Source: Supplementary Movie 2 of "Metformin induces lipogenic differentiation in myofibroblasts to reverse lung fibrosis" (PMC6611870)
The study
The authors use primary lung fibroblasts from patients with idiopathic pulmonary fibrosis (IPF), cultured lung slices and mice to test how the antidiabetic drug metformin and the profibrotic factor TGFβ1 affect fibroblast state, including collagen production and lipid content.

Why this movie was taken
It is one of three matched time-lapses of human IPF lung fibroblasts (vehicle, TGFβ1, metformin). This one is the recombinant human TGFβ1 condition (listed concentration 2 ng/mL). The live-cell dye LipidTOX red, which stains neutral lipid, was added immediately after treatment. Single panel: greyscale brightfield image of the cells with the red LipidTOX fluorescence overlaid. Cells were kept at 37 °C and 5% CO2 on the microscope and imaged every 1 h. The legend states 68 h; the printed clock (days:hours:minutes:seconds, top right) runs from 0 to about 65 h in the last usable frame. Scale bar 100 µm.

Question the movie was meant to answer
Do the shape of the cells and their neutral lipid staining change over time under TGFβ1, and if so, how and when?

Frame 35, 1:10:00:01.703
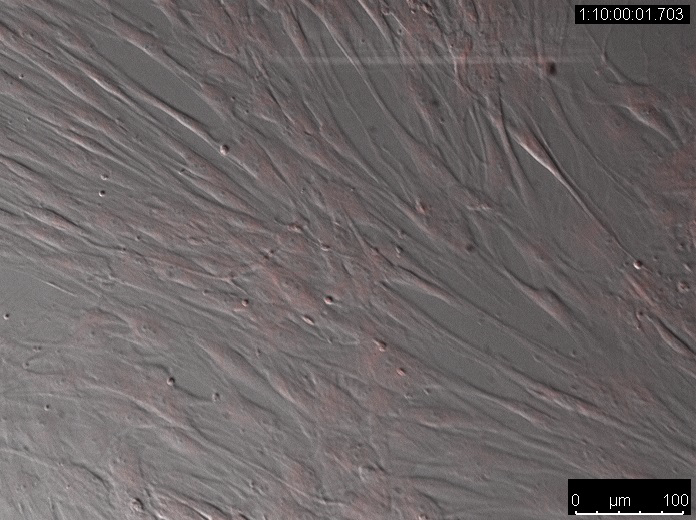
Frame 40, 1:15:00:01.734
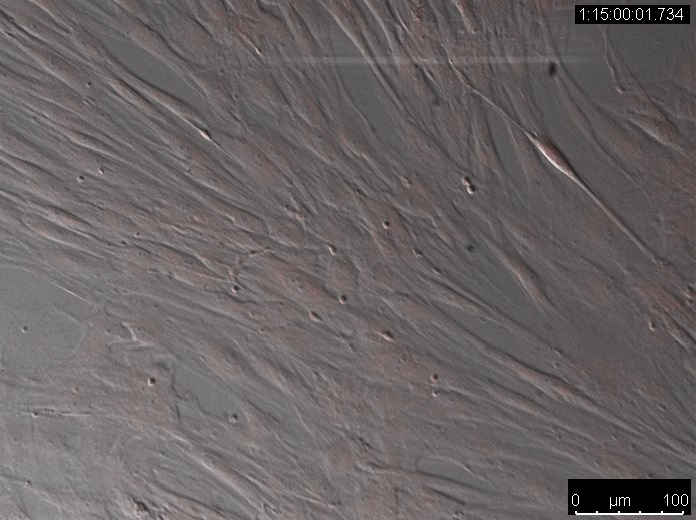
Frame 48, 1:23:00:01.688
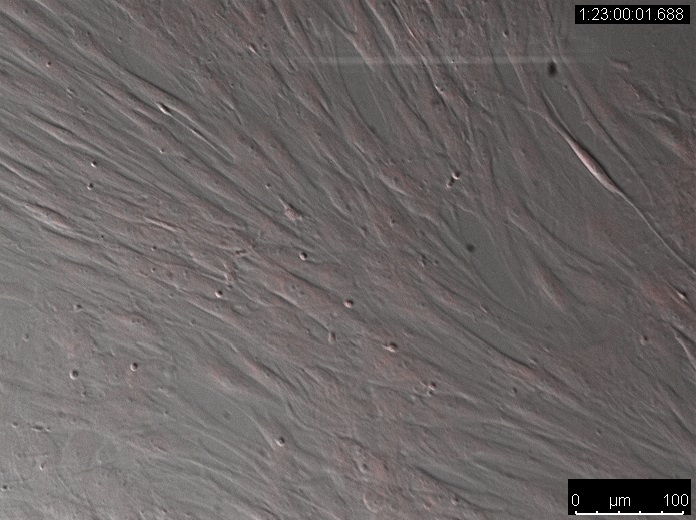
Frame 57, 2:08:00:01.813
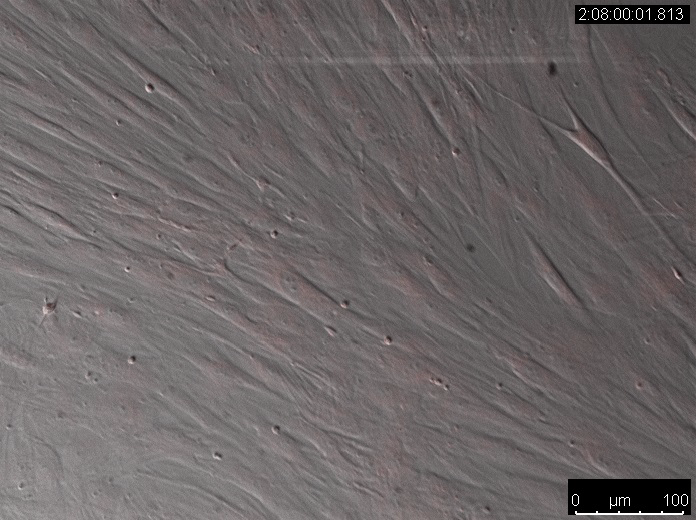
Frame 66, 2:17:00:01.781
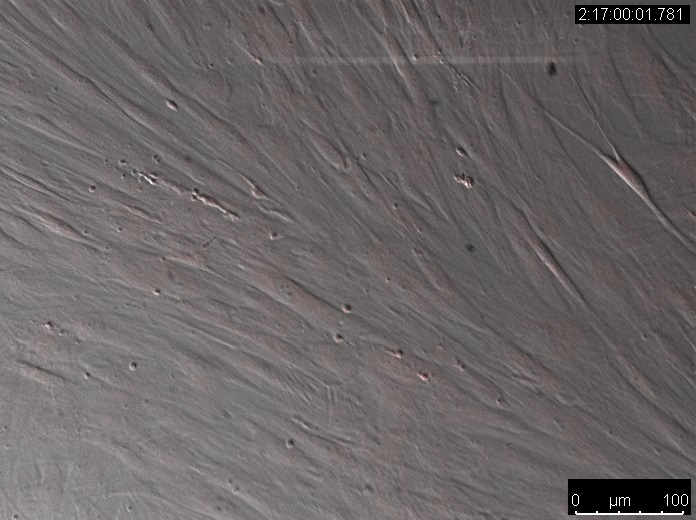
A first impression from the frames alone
A strand breaks into aligned beads within about two hours, probably elongated cells fragmenting in place. At 63 h the strand carries only a few isolated small bodies. By 65 h a row of refractile beads runs along it for more than 100 µm, in the direction of the bundle. Dying fibroblasts usually retract and round up first, as the spiky lower-left cell seems to do at 53 h. Here the beads keep the outline of the strand, so adhesions probably held while the cell body broke up, or several neighbours on one strand died almost together. Apoptosis of a well-anchored, tense cell is a guess. Pearling of a thin process or loose debris caught along the strand are alternatives. The event falls at the very end, so its outcome is not seen.

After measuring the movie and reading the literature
One fibroblast breaks into beads where it lay
Near the end of the TGFβ1 movie, one strand site, probably one long lung fibroblast, loses its outline within a single hour and becomes a row of shiny beads and a narrow shrunken body, most likely an ordinary cell death, though no death marker was used.

The tests that would prove the claim cannot be run here: there is no death marker, no nuclear or membrane label, one image per hour, and only two images after onset.

The first reader saw a strand in the TGFβ1 movie turn into aligned beads and proposed that elongated cells had broken up in place. The change itself is real, at one site in one of three movies. At 63 h an elongated cell with a clear edge lies on the strand. At 64 h that outline is gone, replaced by a cluster of bright beads and, further along the axis, a narrow body with beads at its end. Together they span about 107-114 µm, with a gap. It happens within one interval, not two. Strand contrast doubles while six parallel bands do not change. Matched against itself an hour later, the cell scores 0.91-0.95 over six intervals, then 0.48; the right-hand site falls to 0.28. Two adjacent boxes stay near 0.9 and 0 of 112 random boxes is that low, though the tested boxes were chosen after seeing the event. Shift and brightness are normal.

Some measurements cut the other way. The right-hand body is fairly stable in its last hour (0.77) and looks smoother, as a contracted living cell or a daughter might. One bead was on the strand before. A low detection threshold does not separate before from after.

Division is unlikely but open: 0 of 9 rounding or division events inspected across the movies shed rows of beads, and those cells flattened again within a few frames. Debris lying on an intact cell fits poorly because the cell's edge is no longer visible.

Death of one cell, perhaps two, is the best reading, about 70%. Serum starvation before treatment and detectable cleaved PARP1 in vehicle cells make occasional apoptosis plausible. That adhesions held is untested, since a rounded stage shorter than an hour would be missed. Nothing ties the event to TGFβ1 or tension: there is one field per condition and 0 of 2 other movies shows the same event. Of three candidate deaths inspected in this movie, only this one forms a row.

The paper says nothing about death in these movies, and its TGFβ1 figure has no death readout. The nearest known result is that apoptotic adherent cells, mouse fibroblasts included, leave an anchored footprint that rounds into vesicles. What remains is a single unlabelled human example of a known kind of event, of low interest unless repeated with a caspase reporter and faster imaging.

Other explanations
1) Division with two blebbing daughters (about 0.13). For: two groups on one axis, beads near the ends in frame 65, right body smoother in frame 66, and round-up can fall between frames. Against: in 9 inspected rounding or division events (main 3, vehicle 4, metformin 2) 0 of 9 shed rows of beads; cells or daughters were smooth and flattened again within about 1-4 frames. Here the left group is a spray of separate beads and both sites gain contrast in frame 66.
2) Loose debris settling along the strand (about 0.09). For: many small bodies drift in this field and one was already on the strand; beads lying on top would also lower the match score. Against: the cell's edge itself is no longer visible, in the gap as well.
3) Pearling or contraction of a living cell or process (about 0.06). For: knobbed filament in vehicle. Against: that one persists about 15 h, and here a cell body changes within 1 h.
4) Non-apoptotic lysis: inside the death total, not separable without markers.
5) Imaging artefact (under 0.02): drift, brightness and frame-difference checks negative.

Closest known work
Nearest: PMC12528690 (opened, passages read). Apoptotic adherent cells, including mouse embryonic fibroblasts, retract and leave anchored membrane tracks within the old outline that round into vesicles of about 2 µm; about 80-99% of apoptotic cells did so. Same: vesicles within the footprint of an adherent dying cell. Differs: induced, marker-proven death, with the body retracting first; MEFs are said not to form apoptotic bodies readily. Left as new: only one unlabelled human IPF example, in line with a packed bundle.
PMC4490561 (opened, passages read): beads-on-a-string protrusions of apoptotic monocytes; actively extended, and not found in the neuronal and epithelial cells tested.
PMC5946418 (abstract opening only): TGFβ1, stiffness and Fas in fibroblasts. PMC6861265 (abstract opening only): lung myofibroblasts described as apoptosis-resistant.

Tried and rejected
An automatic search for sudden contrast jumps ranked this event third in the main movie; the two above it were a dividing pair (frame 5) and the spiky contracting cell (frame 54), so the detector finds visible cases. Of three candidate deaths inspected here, the spiky cell shrinks over about 9 h (frames 54-63, not proven dead), and the right-hand fragments (about 461,178, frames 59-66) gather into a clump; neither forms a lasting row. LipidTOX gave no useful contrast. The first matching script returned no output and was rerun with fewer frames and boxes.

